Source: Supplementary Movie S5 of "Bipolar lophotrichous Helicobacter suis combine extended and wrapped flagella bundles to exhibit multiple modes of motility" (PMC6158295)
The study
H. suis is a stomach bacterium of pigs and humans with a tightly coiled body and a tuft of 4–10 sheathed flagella at each end. The authors film live, unlabelled cells in broth (BB10) and in purified porcine gastric mucin (PGM), and measure cell shape, speed, path and body rotation while inspecting the flagellar bundles by eye.

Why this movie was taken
It is one of the high-magnification examples used to describe how individual cells swim. The bacteria (strain HS5) are in 15 mg/ml PGM at pH 6, at room temperature. It is a single phase-contrast view (100X oil lens) with no fluorescent marker; grey levels are optical contrast only. Flagella are visible, if at all, only as bundles. Cells can drift out of focus. Recorded at 100 frames per second (10 ms per frame), labelled for display at 30 fps; no running clock. Scale bar 5 µm. The paper does not say what the other dark shapes in the field are.

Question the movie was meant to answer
How are the flagellar bundles at the two ends placed relative to the body, and how do the cell's position, orientation and body rotation behave over time?

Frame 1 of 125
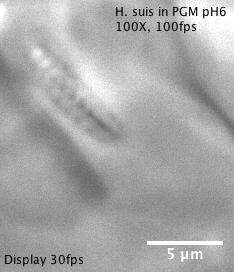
The subject is a live *H. suis* cell, a rigid, tightly coiled body with a tuft of sheathed flagella at each pole. In polar flagellates generally, ion-driven rotary motors turn the filaments, which gather into a helical bundle. The body counter-rotates to balance the torque, and its own helical shape may add some thrust. With a tuft at each end, the cell must coordinate two propellers: one bundle can extend behind the body while the other folds back around it, and exchanging those arrangements could reverse the swimming direction. Mucin at pH 6 is a viscous solution, whereas gastric mucin gels at about pH 4 and below, so the cell should be able to turn and swim here unless something holds it. The movie tests where the bundles sit and whether body rotation actually yields travel.

At this moment the cell lies obliquely, about 8 µm from end to end including any bundle. Alternating light and dark patches along it fit the turns of a coiled body, with two bright spots at one pole. Toward the opposite end runs a straight dark streak some 3 µm long, possibly a flagellar bundle but perhaps a body edge. A single frame cannot establish rotation, travel or which pole leads.

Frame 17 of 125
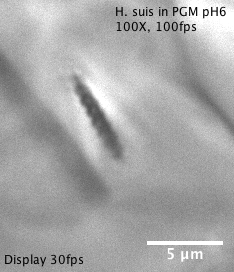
The cell is levelling into, or swimming obliquely through, the focal plane while its motors throw its long axis back and forth. Over about 160 ms the dark body resolves from the lower pole upward, with relapses whenever the cell tips out of focus again, until a tapered, scalloped rod about 5.5–6 µm long is sharp, its scallops matching a tight helical body. The streak I considered a bundle is therefore more likely the first part of the body to come into focus.

The wobble is violent: in the second half the axis swings by as much as 25–30° between successive 10 ms frames and often swings back in the next. A body counter-rotating against off-axis bundles would probably do this, and the shifting pattern of turns fits rotation, but the motion is too fast for this frame rate to give a rate or handedness. The lower pole ends only about 1.5 µm farther on, partly through tilt, and the upper end of the sharp body hardly advances in the second half, so sustained swimming is not yet shown. Faint hooked wisps beside the out-of-focus upper pole could be a bundle or defocused body; neither bundle is resolved.

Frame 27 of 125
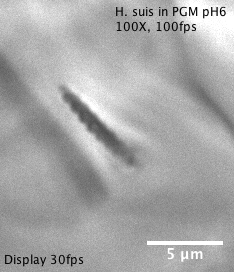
The cell is probably turning its flagellar motors with little headway, so most of their torque goes into spinning and wobbling the body. Over these 100 ms its axis flattens by about 16° in the first 10 ms, then rocks by roughly 5–10° from frame to frame before flattening again at the end. Thermal motion should turn a rod this long by only a degree or two in 20 ms, less in viscous mucin, so active torque is likely.

The body's sharp length varies between about 3.5 and 6.5 µm. As the cell is rigid, its ends must be tipping in and out of focus, which suggests a conical wobble. The changing scallops and pale patches fit a rotating coil, though the rate and handedness remain unreadable. Averaged over the wobble, the body's midpoint creeps only a few tenths of a micrometre toward the lower pole while more of the body comes into focus, so there is still no clear run; opposing bundles or a mucin tether could explain that.

A faint flare recurs beside the lower pole, which looks thickened or forked in some frames and plain in the next, while smudges flank the upper pole. Bundles sweeping round each end would look like this, but no filament is resolved.

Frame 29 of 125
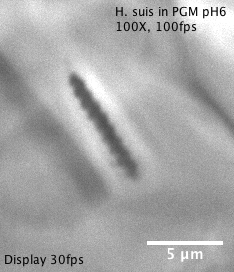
The cell swings back as it levels into the focal plane, as expected if motor torque is driving its body around a cone rather than pushing it forward. Its axis steepens by about 12° in 20 ms, roughly two-thirds of it in the first 10 ms. The poles move to opposite sides, the upper one by about 1 µm and the lower by less. The cell therefore pivots within its body, which argues against a simple hinge at one stuck pole, though not against all mucin contact.

The body now looks about 7.5 µm long and scalloped along most of its length, with the lower pole darker and sharper, so the 6 µm I gave earlier was probably foreshortened. The changed scallops still fit axial rotation, but cannot separate it from tilt. The midpoint shifts only about 0.4 µm, mostly sideways, so the cell gains no clear headway. The flare beside the lower pole fades and a faint bump appears on the opposite flank, perhaps a bundle sweeping round; neither bundle is resolved.

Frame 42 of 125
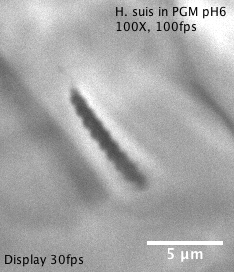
The cell's body is turning about its long axis while its poles circle. Its axis swings back and forth by up to 24°, with single swings of about 17° in as little as 10 ms. The nearly full-length body is also slightly bowed, and the bow flips from one flank to the other every 20–30 ms, with a straight shape in between. A rigid, gently curved rod turning on its axis would do this, whereas tilt alone would not easily flip the bow. The scallops march along the body in step with the bow, by about two and two-thirds turns in 110 ms, which gives some 24 revolutions per second if the cell turns less than half a turn per frame. Handedness remains unreadable.

The midpoint advances about 0.9 µm toward the lower pole in 130 ms, with a partial backward step, against a still background. This is slow swimming at roughly 6–7 µm/s, so it loosens my earlier view that the cell makes no headway. Small knobs appear beside the lower pole near the end, and faint smudges lie off the upper pole for a frame or two; these may be bundles, but neither is resolved.

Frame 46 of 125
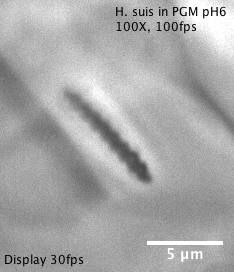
The cell's body rotation slows sharply while its poles continue around their cone, and it makes no net travel here. The bow holds on one flank for about 20 ms, then passes through a nearly straight shape to the opposite flank, and the scallops advance by only about a quarter of a turn in 40 ms. That is some 7 revolutions per second, against roughly 24 just before, so the net torque on the body has fallen. The poles also trade focus: the upper one starts dark and ends pale, while the lower one sharpens. That adds the out-of-plane tipping expected of a three-dimensional wobble rather than a flat rocking motion.

The axis flattens by about 7°, mostly in the first 20 ms, then nearly stalls. Handedness remains unreadable. The midpoint ends within about 0.2 µm of where it began, so the earlier slow advance stops as the spin slows. Opposing bundles whose torques and thrusts nearly cancel would explain both changes together, and mucin contact could too, but neither bundle is resolved.

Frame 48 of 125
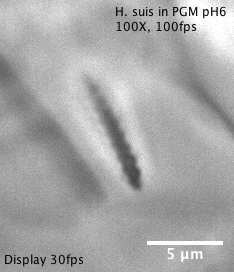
The cell is sweeping back around its wobble cone, so its poles are still being driven sideways while its spin on the long axis almost pauses. After nearly stalling, its axis steepens by about 18°, split almost evenly between the two 10 ms steps. The upper pole swings about 1.6–1.8 µm and the lower one only about 0.9 µm in the opposite direction, so the cell pivots within its body but nearer the lower pole. Uneven drag or thrust from the two bundles could cause this, as could mucin contact; the frames do not separate them.

The upper pole pales while the lower stays sharp, consistent with the cell tipping out of the focal plane. The bow stays on the same flank and the scallops hardly advance even as the axis steepens, so wobble is not simply a readout of body rotation: sideways force from the bundles can swing the cell while the body barely turns. The midpoint moves only about 0.4 µm, mostly sideways, and neither bundle is resolved.

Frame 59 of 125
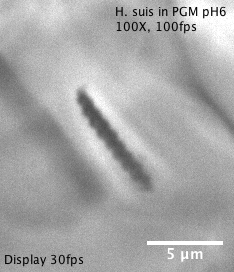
The cell completes a wide, uneven sweep of its wobble cone while its body turns only slowly. Its axis barely moves for 20 ms, steepens by about 11° over the next 20 ms, and pauses briefly. It then falls back some 16° within a single 10 ms frame before easing through another 8° over 50 ms. This total swing of nearly 25° matches the widest seen so far.

The poles exchange focus: the upper sharpens as the axis steepens, then the lower pales, supporting three-dimensional precession over flat rocking. The bow crosses from one flank to the other just once and the scallops advance by a little under one turn in 110 ms, about 8 revolutions per second, a third of the earlier rate; handedness stays unreadable. On the return the upper pole again travels about 1.7 times as far as the lower, so the off-centre pivot persists.

The midpoint gains only about 0.5–0.6 µm toward the lower pole. A small spot stands off one flank just behind the upper pole for one frame, and a bump beside the lower pole comes and goes from frame to frame. These could be bundles lying back along the body, but no filament is resolved.

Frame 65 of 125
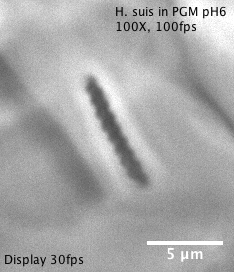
The cell turns back toward its upper pole as its body rotation stops and begins to creep the other way, so the net torque and thrust have changed sign together. The scallops, which had been advancing slowly in one sense, drift back by about a fifth of a turn in 60 ms, and the bow stays on one flank throughout. The axis first flattens by about 2–3°, then steepens by roughly 8° over the next 20–30 ms. Early in that steepening the midpoint moves about 0.4–0.5 µm toward the upper pole, then nearly halts, which undoes the previous interval's small gain. A shift in the balance between two opposed bundles would probably do this, though recoil from mucin could explain so short a step.

Both poles are mostly sharp and the body stays near 8 µm, so the cell lies almost flat and the steepening is a true in-plane turn. A bulge beside the lower pole is clearer in every second frame late on, while the body's own scallops barely move. It therefore does not report fast body rotation. Something held close to the body near that pole is turning independently of it, most likely a flagellar bundle folded back along the body.

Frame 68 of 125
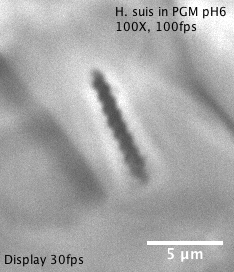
The cell keeps easing toward its upper pole while its body turns slowly, at about 6 revolutions per second, in the new sense. The bulge beside the lower pole is weak at first, clear 10 ms later, weak again, and clear once more, continuing the alternation just before. Over the same frames the scallops shift by only about a fifth of a turn, so the bulge is not fixed to the body. A flagellar bundle wrapped back around the lower-pole end and turning about once every two frames would fit; 50 revolutions per second is the camera's limit, so its true rate could differ and handedness is unreadable.

The axis wavers by only 3–4° and ends slightly steeper. The midpoint shifts about 0.2 µm along the body toward the upper pole and 0.4 µm sideways. A fast bundle beside a slowly turning body means that its torque is largely being cancelled, probably by the opposing bundle at the other end.

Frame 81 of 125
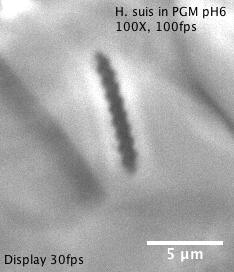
The cell swims slowly with its upper pole leading, and its body now rotates steadily in the opposite sense to its earlier lower-pole-first advance. Over 130 ms its midpoint moves about 0.9–1.0 µm along the body, roughly 7 µm/s, while nearby landmarks stay put. In the same time the bow crosses flank to flank and back, and the scallops march through a little more than one turn, about 9 revolutions per second. Each turn therefore carries the cell about 0.8 µm, close to one pitch of its coil (about 0.9 µm), much as a screw would. Travel and rotation reversing together is a motor-driven reversal rather than passive drift.

The axis steepens by only about 10°, without the swings of over 10° in 20 ms seen earlier, and both poles stay mostly in focus. Slower rotation probably explains this calmer course. The bump beside the lower pole still comes and goes much faster than the body turns, as a bundle wrapped there would. No bundle is seen trailing behind the lower pole, so the reversal need not involve a bundle swinging out; the opposite bundle may simply have gained the upper hand.

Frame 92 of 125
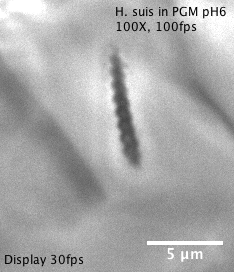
The cell's slow run toward its upper pole falters as its body almost stops turning. Over 110 ms the midpoint advances only about 0.2 µm along the body, far below the earlier 7 µm/s, but shifts some 0.5 µm sideways, mostly in the second half. The scallops drift through only about half a turn, with the bow settled on one flank, so rotation and axial travel fade together. The axis wavers by a few degrees and ends about 4° steeper. Off-axis bundle thrust could push the cell sideways, as could flow.

The motors have not stopped. The bump beside the lower pole appears on the same flank in every second frame while the coil beneath it barely moves. Beside the upper pole a small dark spot, clearly off the body edge and about 1–2 µm behind the tip, shows on one flank, on the opposite flank 10 ms later, and back on the first 20 ms after that; by the end faint wisps flank the pole on both sides. Bundles wrapped back around both ends and sweeping round a nearly stationary body would look like this, although no continuous filament is resolved. No bundle trails beyond either pole.

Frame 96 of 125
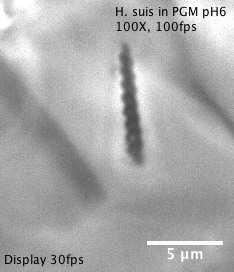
The cell carries what is very probably a flagellar bundle folded back around its upper pole and sweeping about that end. A faint patch beside the pole shows on one flank, fades, appears on the other, and 10 ms later is back on the first flank as a distinct spot. It then lies about 1.8 µm behind the tip and clearly off the body edge, so it is hard to explain as body coil. It also moves with the cell, which weakens the defocused-mucin explanation, but no continuous filament is resolved.

The body itself hardly turns: its scallops shift by only about a quarter of a turn in 40 ms and its bow stays on one flank. The bump beside the lower pole is still clearer in every second frame, so it too belongs to something turning independently of the body, most likely a second wrapped bundle. The two patches do not keep the same rhythm, as expected of separately driven bundles, though both are undersampled. The axis steepens steadily by about 4°, and the midpoint moves some 0.15–0.2 µm toward the upper pole but 0.4–0.5 µm sideways, so there is no clear run. No trailing bundle is visible at either pole.

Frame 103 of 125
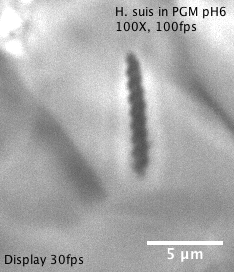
The cell reverses its travel and heads lower pole first, and its body reverses its rotation at the same moment, probably because the balance between its two bundles has flipped. For the first 20 ms the scallops are still creeping in the old sense and there is no axial headway. They then stop and begin to march the other way, gaining about 0.7 turn in 50 ms (some 14 revolutions per second), and the bow crosses to the other flank. The midpoint follows, advancing about 0.7 µm along the body in 40 ms, with most of that gain in the last 20 ms, while the neighbouring landmarks stay put. That is roughly 15–20 µm/s, faster than the earlier push toward the upper pole. Reversed rotation argues for a change in motor drive rather than recoil.

The axis jitters by only 2–3°. The distinct spot beside the upper pole is gone within 10 ms, but a bump returns there 10 ms later, pressed closer to the body. A knob also stands off one flank near the lower pole, about 1.7 µm behind its tip, where the alternating bump has been all along. Nothing extends beyond either pole, so there is no sign of a bundle swinging out to trail; both bundles probably stay wrapped while one comes to dominate.

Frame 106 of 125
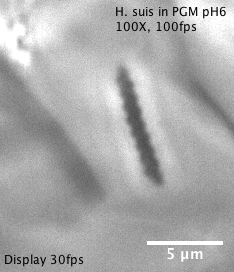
The cell extends its lower-pole-first burst for 20 ms, then nearly stalls as its wobble returns. Its midpoint advances about 0.7 µm along the body in two steps, roughly 30 µm/s, before barely moving axially in the last 10 ms. The body keeps turning in the new sense, by about 0.4 turn in 30 ms (some 13 revolutions per second), and the bow changes flank. Bright material farther off shifts in a similar direction, so local flow may contribute, although the neighbouring dark shapes stay nearly put.

The axis swings by about 13° in 30 ms, fastest in the middle. The two poles sweep sideways in opposite directions by similar amounts, about 1 µm at the upper pole and 0.8 µm at the lower, so the cell pivots near its middle, still slightly toward the lower pole. That weakens the idea of a lasting mucin contact near the lower pole.

The upper pole pales while the lower tapers and sharpens, consistent with tipping. The knob near the lower pole is hidden here, as expected if a bundle has swept in front of or behind the body; no filament is resolved and none trails behind.

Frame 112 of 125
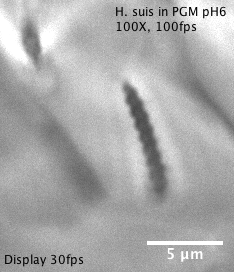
The cell resumes its lower-pole-first travel after a pause, with fast body rotation and wobble alongside it. Its midpoint barely moves for 10–20 ms, then advances in uneven steps, gaining about 0.9 µm along the body in 60 ms (roughly 15 µm/s). The bow changes flank within 20–30 ms and the scallops advance about one and a half turns, some 25 revolutions per second and in the same sense as the previous burst. Rotation this fast in the new sense makes sustained reversal more likely than recoil. However, a bright object farther off darkens into a tapered shape while moving a similar distance in a similar direction. It might be another cell, or material carried by shared flow, although the adjacent dark shape stays put.

The axis holds for 30 ms, flattens by about 4–5°, then swings back about 7° within 10 ms, and the poles trade focus, supporting precession as well as rotation. A faint speck just beyond the trailing upper pole midway could be bundle, but appears only momentarily; nothing persists behind that pole as an extended bundle should.

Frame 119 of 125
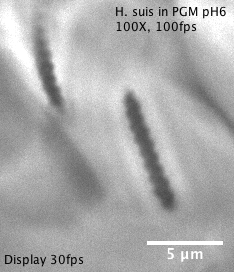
The cell keeps swimming lower pole first while its body spins fast and wobbles strongly, so the reversal now looks sustained rather than recoil. Its midpoint gains about 0.7–0.8 µm along the body in 70 ms, roughly 11 µm/s, slower than the last burst, while the scallops advance about one and three-quarter turns, again near 25 revolutions per second. The axis flattens by up to 6–8°, steepens by some 16° within 10 ms, then swings most of the way back in 20 ms, and the bow and scallops change flanks as rotation with precession would produce. A knob shows beside the lower pole near the end, about where the earlier bump lay, so a bundle is probably still wrapped there.

The object farther off resolves into a tapered, scalloped rod, very probably a second *H. suis* cell. Its leading tip advances about 3 µm, partly because more body enters focus, while the adjacent dark shape stays put. Uniform flow is therefore a weaker explanation for the first cell's progress than I suggested.

A faint haze ahead of and beside the second cell's leading pole travels with it, possibly a bundle folded around that end. No filament is resolved on either cell.

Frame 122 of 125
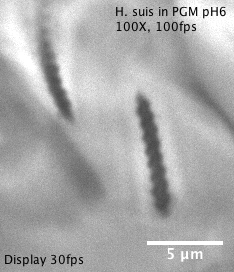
The cell's forward push weakens while its wobble stays strong, so lower-pole-first progress is again stop-and-go. Its midpoint gains about 0.3 µm along the body, nearly all in the first 10 ms, then stalls axially. Body rotation slows with it, to about a third of a turn in 30 ms (some 11 revolutions per second). The axis flattens by about 2–3°, steepens by some 12° in the next 10 ms, then holds. During that swing the upper pole moves about 0.9–1.0 µm and the lower about 0.7 µm the other way, so the pivot stays within the body, slightly nearer the lower pole. A bow appears with the swing and the clearest scallops switch flanks, consistent with rotation.

The second cell advances by about 1 µm in 30 ms. The rear of its sharp body shifts similarly, so it is truly travelling, not merely coming into focus. The haze beside its leading pole fades, making my folded-bundle suggestion there less secure; no bundle is resolved on either cell.

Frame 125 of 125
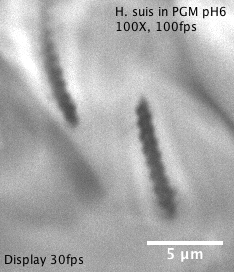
The cell ends the movie still wobbling strongly and turning on its long axis, gaining only a little ground with its lower pole leading. The axis first swings back flatter by about 12° in 10 ms, with no axial gain. It then steepens by about 4–5° in each of the next two frames, almost to its starting angle, while the midpoint advances roughly 0.3 µm along the body. In the first swing the upper pole moves about twice as far as the lower, so the cell again pivots nearer its lower pole. The bow changes flank and the scallops advance about half a turn in 30 ms, some 16 revolutions per second, in the same sense as the whole lower-pole-first run.

The second cell advances only about 0.5–0.6 µm, roughly half its previous speed.

Overall, the first cell rotates, precesses and changes travel direction, and its body rotation changes sense with its travel. The lower-pole end still looks thickened and knobbed in these last frames, as a wrapped bundle would make it. With independently turning patches seen earlier beside both poles, and nothing extended beyond either, both bundles wrapped around the body is the best reading, although no continuous filament is resolved.

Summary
*H. suis* swims by turning a flagellar tuft at each pole while its rigid, coiled body counter-rotates. Travel depends on how the two tufts' forces combine. Here the cell levels into focus as a scalloped rod about 8 µm long, its axis at first swinging up to 25–30° within 10 ms. It creeps lower pole first while its body spins at about 24 revolutions per second (0.3–0.42 s), then slows to some 6–8 per second. Near 0.6 s both rotation and travel reverse: the cell drifts about 2 µm upper pole first until about 0.98 s (mean 5 µm/s), turning 8 times a second at most and almost stopping at the end. Both reverse again near 0.98 s, and it covers about 3.9 µm lower pole first by the end (mean 14 µm/s, about 19 revolutions per second) in uneven, wobbling bursts. A second cell enters late, moving in a similar direction. Small patches beside both poles keep sweeping while the body nearly stands still, so two opposed, wrapped bundles probably compete and a shift in their balance reverses the cell.

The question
Position and orientation are readable: lower pole first until about frame 60, upper pole first to about 98, then lower pole first to 125, with the axis ending nearly 30° steeper than at frame 46. Body rotation is measured from frame 31 on by two agreeing signs, the bow switching flanks and the scallops marching along the body; the rates assume less than half a turn per frame, and handedness is not established. Bundle placement is answered indirectly. A bump about 1.5–2 µm behind the lower tip flickers every second frame (clearest in frames 57–72 and 84–98) while the coil beneath barely moves, and a spot beside the upper pole jumps from flank to flank (frames 84–98). Nothing extends persistently beyond either pole. This fits the authors' caption, which classes the movie as WW, both bundles wrapped. In other work on this species, WW runs are slow and reorient often, possibly because the bundles pull in opposite directions (PMC10058440).

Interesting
First, the cell drifts sideways as well as along its axis, about 1.5 µm between frames 68 and 106, mostly after frame 82 while the body hardly turns; fixed landmarks rule out stage movement. Off-axis thrust, a nearby surface or weak flow could do this. Tracking passive beads and cells at several distances from the glass would separate these.

Second, the cell advances about 0.75 µm per body turn in both directions after frame 60, close to its coil pitch of about 0.9 µm, but only about half that in the early fast spin. The body may be corkscrewing through the mucin, or thrust and torque may simply scale together. I have moderate confidence, as the rates come from one cell. Straight or less coiled cells, and recording at 500 frames per second or more, would test it.

Third, the second cell ends nearly parallel to the first and travels the same way. Aligned mucin, shared flow or hydrodynamic coupling could explain this, but two cells may match by chance. Orientation statistics across many pairs, in broth and mucin, with beads and immotile cells as controls, would decide.

